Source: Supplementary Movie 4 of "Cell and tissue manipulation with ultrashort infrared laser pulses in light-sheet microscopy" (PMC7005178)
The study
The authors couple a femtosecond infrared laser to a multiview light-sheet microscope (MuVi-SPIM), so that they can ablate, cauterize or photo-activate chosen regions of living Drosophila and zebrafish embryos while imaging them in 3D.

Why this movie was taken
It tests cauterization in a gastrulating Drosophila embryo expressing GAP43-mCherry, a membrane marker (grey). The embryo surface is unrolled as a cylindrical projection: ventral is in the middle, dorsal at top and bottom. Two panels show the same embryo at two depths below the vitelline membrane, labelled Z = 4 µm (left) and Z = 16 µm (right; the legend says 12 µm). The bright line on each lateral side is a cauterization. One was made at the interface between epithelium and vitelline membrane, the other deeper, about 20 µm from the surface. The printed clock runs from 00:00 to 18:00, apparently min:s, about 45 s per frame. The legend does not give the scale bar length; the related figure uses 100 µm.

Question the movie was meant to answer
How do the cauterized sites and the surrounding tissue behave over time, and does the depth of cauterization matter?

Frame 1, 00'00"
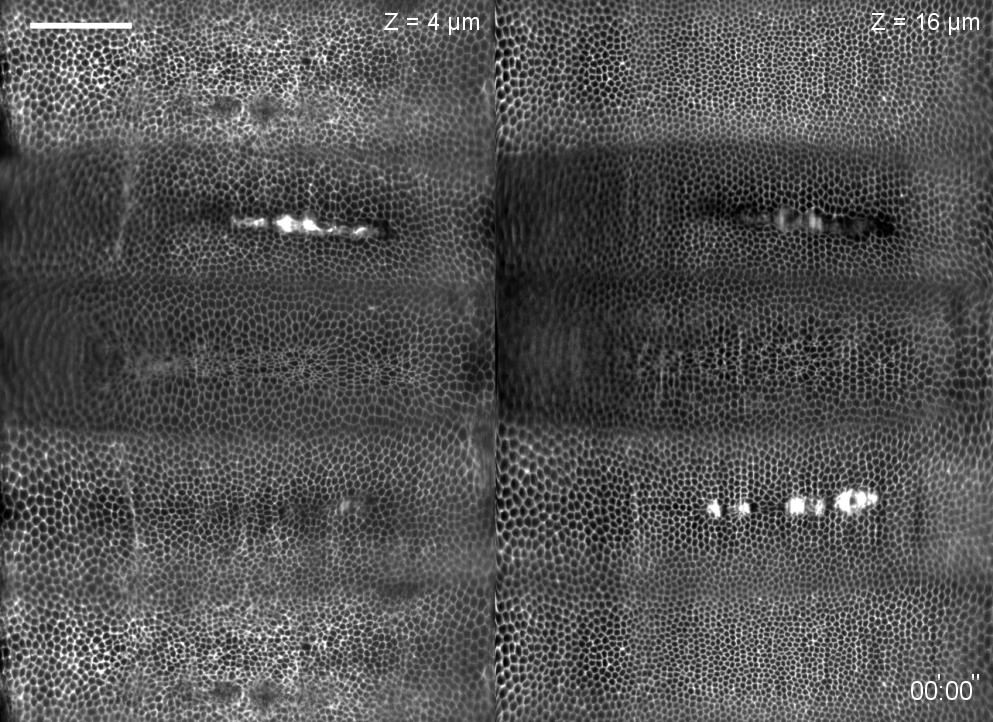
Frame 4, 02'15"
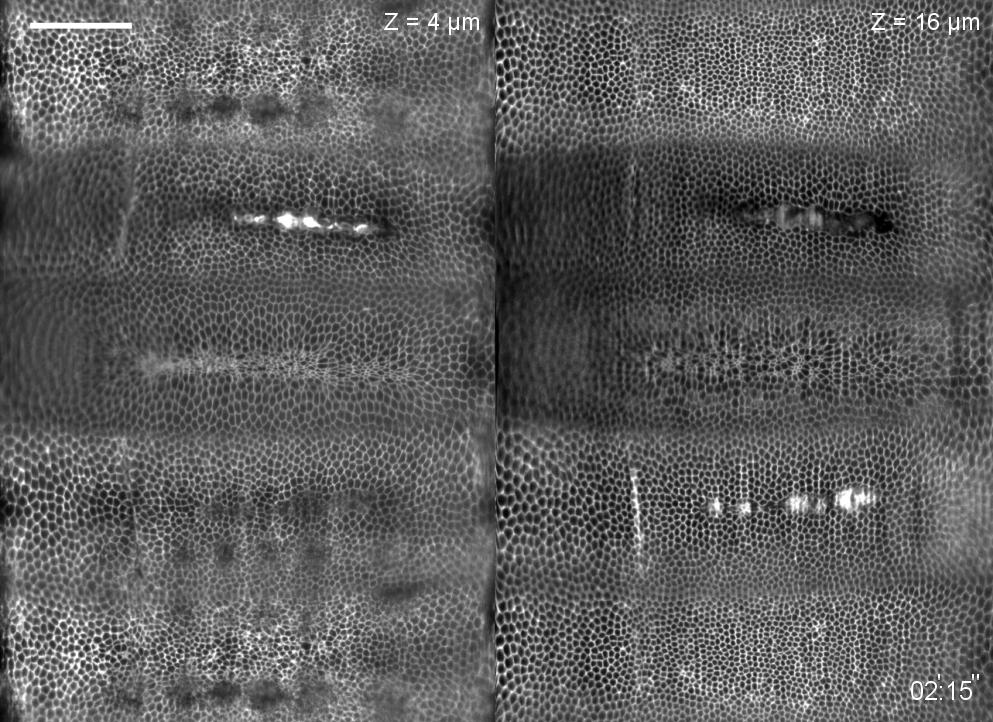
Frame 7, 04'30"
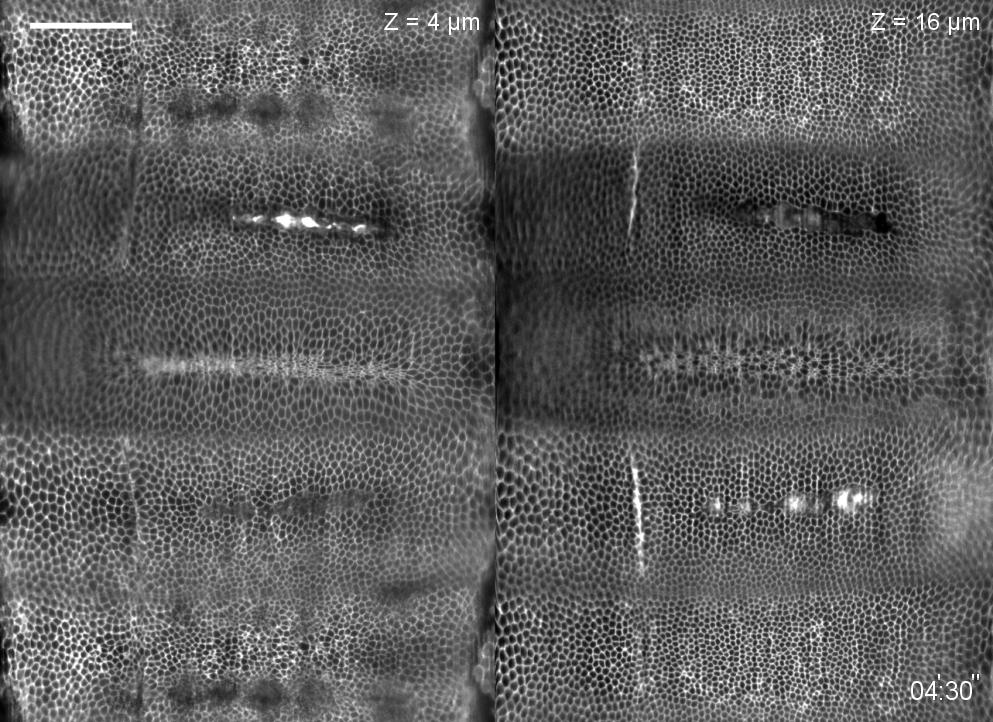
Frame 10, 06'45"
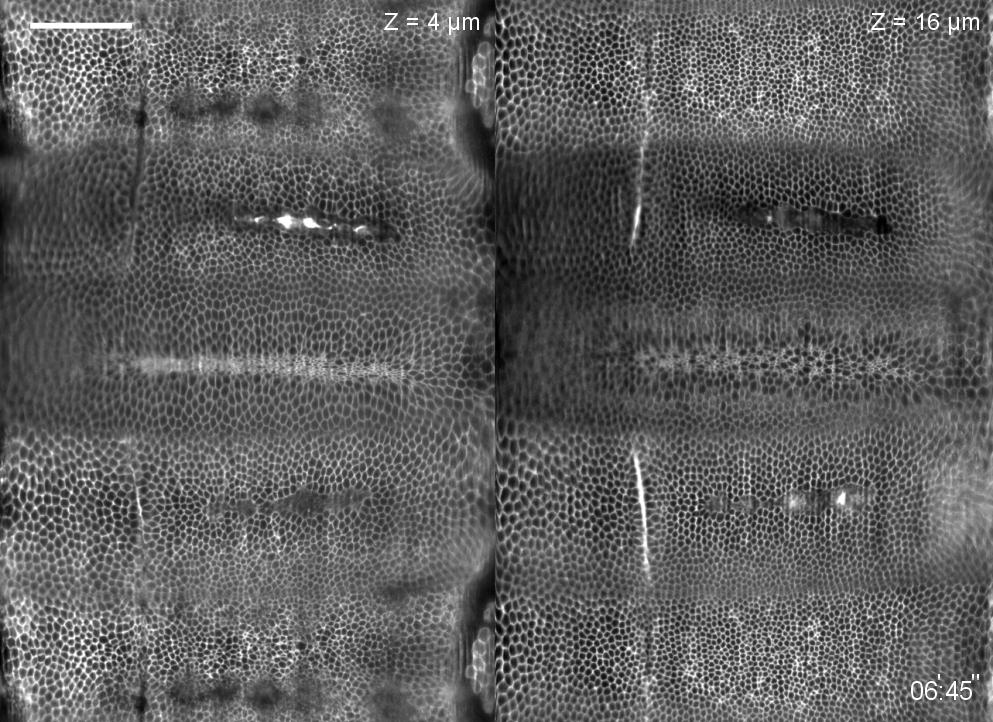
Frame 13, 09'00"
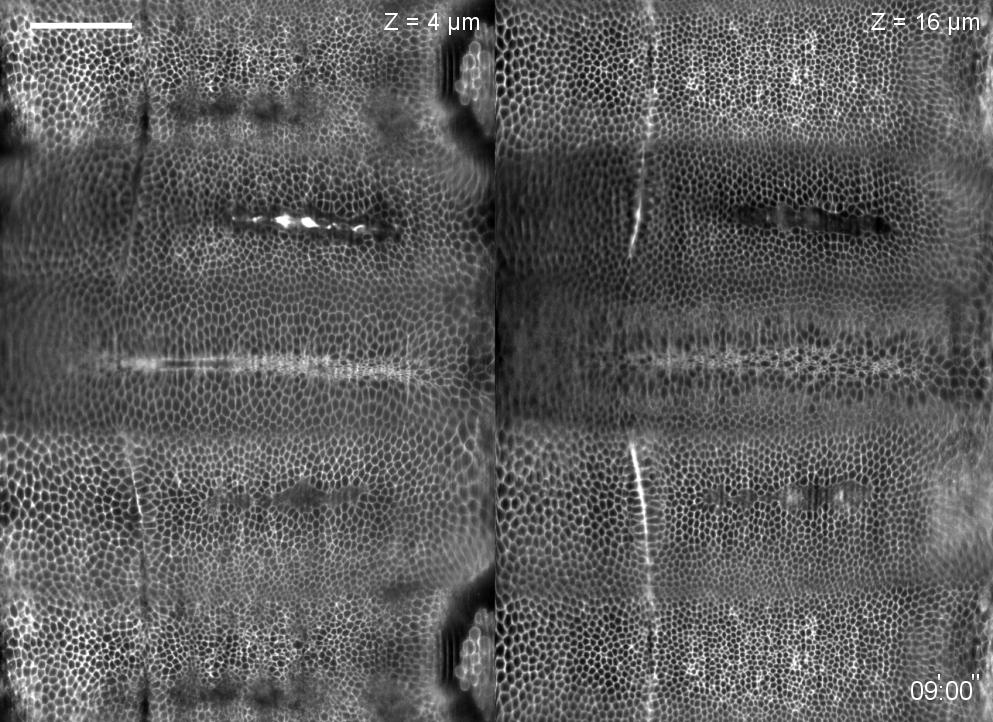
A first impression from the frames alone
Deep-burn bright spots fade and then return at the anterior-posterior positions of two original clumps. Seen: at the start the deep burn has clumps at about four axial positions. The two nearer the head fade first and the two nearer the tail go by about frames 13 to 15. One sharp spot then returns (clear by frames 18 to 19) and more tailward spots appear abruptly at frame 23. By eye the returning spots match the axial positions of the two posterior clumps, although the site has meanwhile moved ventrally by several cell diameters. Inference: the same burnt material probably left this plane and came back while riding in the moving sheet, which argues against pure bleaching or dispersal. The deep burn could then serve as an unplanned fiducial for vertical movement in the lateral ectoderm. New debris from dying cells remains possible.

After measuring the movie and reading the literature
Bright burn residue fades, then spots return
In one fly embryo burned by a laser deep in its flank, bright residue vanished from one imaged depth while its deeper part stayed bright, and four spots later lit up near original head-to-tail positions, but whether the same residue came back from below could not be tested.

The first reader proposed that burned material left the 16 µm view of a gastrulating fly embryo and came back. The test that would decide this, following each clump through the raw stack, cannot be run here, and the indirect tests of the return mostly came out against it. This is one burn in one embryo.

The observation itself stands. Saturated area on the deep-burn flank falls from 633 pixels to none by frame 13 and recovers to 94 by frame 25. Four of four main late spots lie within 3 µm of a first-frame peak, although the site has moved about 49 µm ventrally. One of the four never fully vanished. For the other three, the match would arise by chance in 1 to 4% of random placements, a figure chosen after seeing the data. The surface burn shows no return at 16 µm in any of 25 frames, and nothing appears at 4 µm, so a global display change is not the cause.

The outward half is seen in one clump. In Movie 5, a cross-section of the same embryo, signal at 16 µm is lost by about frame 5 while the clump remains bright at 24-28 µm to frame 12. Its upper edge retreats from about 15 to 25 µm while its lower edge stays near 30 µm. It is being eroded from the apical side, not sinking whole, and its total signal also collapses.

The return is not seen in cross-section. Nothing bright appears at 8-24 µm through main frame 22, where Movie 5 ends; its section may miss the spot by a few micrometres, so this does not disprove a return. I had argued that spots blur and then sharpen as they come into focus. Measured, at most one of four narrows, and the others widen. The basal limit of the scar moves outwards by only 1.5-3.5 µm, against roughly 10 µm needed. Lateral ectoderm is known to shorten in height, and electron microscopy shows dense residue persisting deep, so a return is possible. New debris at the worst-burned sites, residue brightening in place, and a dented surface that shifts the sampled plane are all live alternatives. I give a depth return 0.4.

The source paper states that the deep burn stays mobile and leaves a deposit, but does not describe the fading or return. The nearest earlier paper introduced the method and notes how bright the burns are. What is new is small: depth-ordered loss of burn signal and late spots at matching positions. The residue erodes and dims, so it is a poor fiducial as it stands.

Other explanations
(a) New bright debris or rounded dying cells arising inside the scar: 0.3. For: spots grow in size and brightness rather than sharpen; they sit in round cell-like bodies; most original signal in the section is gone. Against: 4 of 4 position matches, though death at the worst-burned sites would also give these.
(b) Original residue condensing or brightening near the plane without a depth round trip: 0.2. For: spot 796 never vanished. Against: posterior sites were near background for several frames.
(c) Local change of the surface that defines 16 µm, caused by the denting scar: 0.1. For: dent of about 5 µm in Movie 5. Against: this moves the sampled plane in an unknown direction; not testable without the fitted surface.
(d) Bleaching alone, or global display change: excluded as the sole cause, since signal returns on one flank only; the surface burn keeps 158 of 243 saturated pixels. Bleaching may contribute to the fading.

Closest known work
Nearest: PMC4846315 (opened, passages), which introduced this cauterization. Same: infrared burns, same marker and microscope type, burn 5-20 times brighter than membrane, lateral cells moving ventrally. Differs: no depth history of burn signal in the passages read.
PMC7005178 (source, opened): same embryo, mobile deep burn and its late deposit; does not discuss loss or return of signal.
PMC9081377 (opened, passages): lateral ectoderm shortens apicobasally, citing Guo et al. 2022; a possible mechanism, no burn residue.
Left as new: the depth-ordered loss of burn signal and the late spots at 4 positions, in one embryo. Searches for burn residue as a marker found no match.

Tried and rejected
Blur-then-sharpen as evidence of focus: measured and rejected, at most 1 of 4 spots. Returning spot in Movie 5: searched at 8-24 µm, none; same filter gives 37-55 on the visible clump. This is not a disproof, because the section could not be registered to a column by membrane pattern; from Fig 4a it passes by eye near x = 797-800, and spot 796 lies at about 792-793 in f20-f22. Scar boundary against neighbours: the dorsal neighbour also moves outwards late (29 to 20 µm at half maximum, f16 to f22) but the measure is noisy and the ventral ones jump by more than 10 µm, so no comparison is claimed. Boundary depths before f14 are contaminated by the clump. Automatic clump detection locked onto membranes in f1-3, f8 and after f14; values dropped. A check surface-burn crop was wrong, replaced by a check. A check returned nothing.

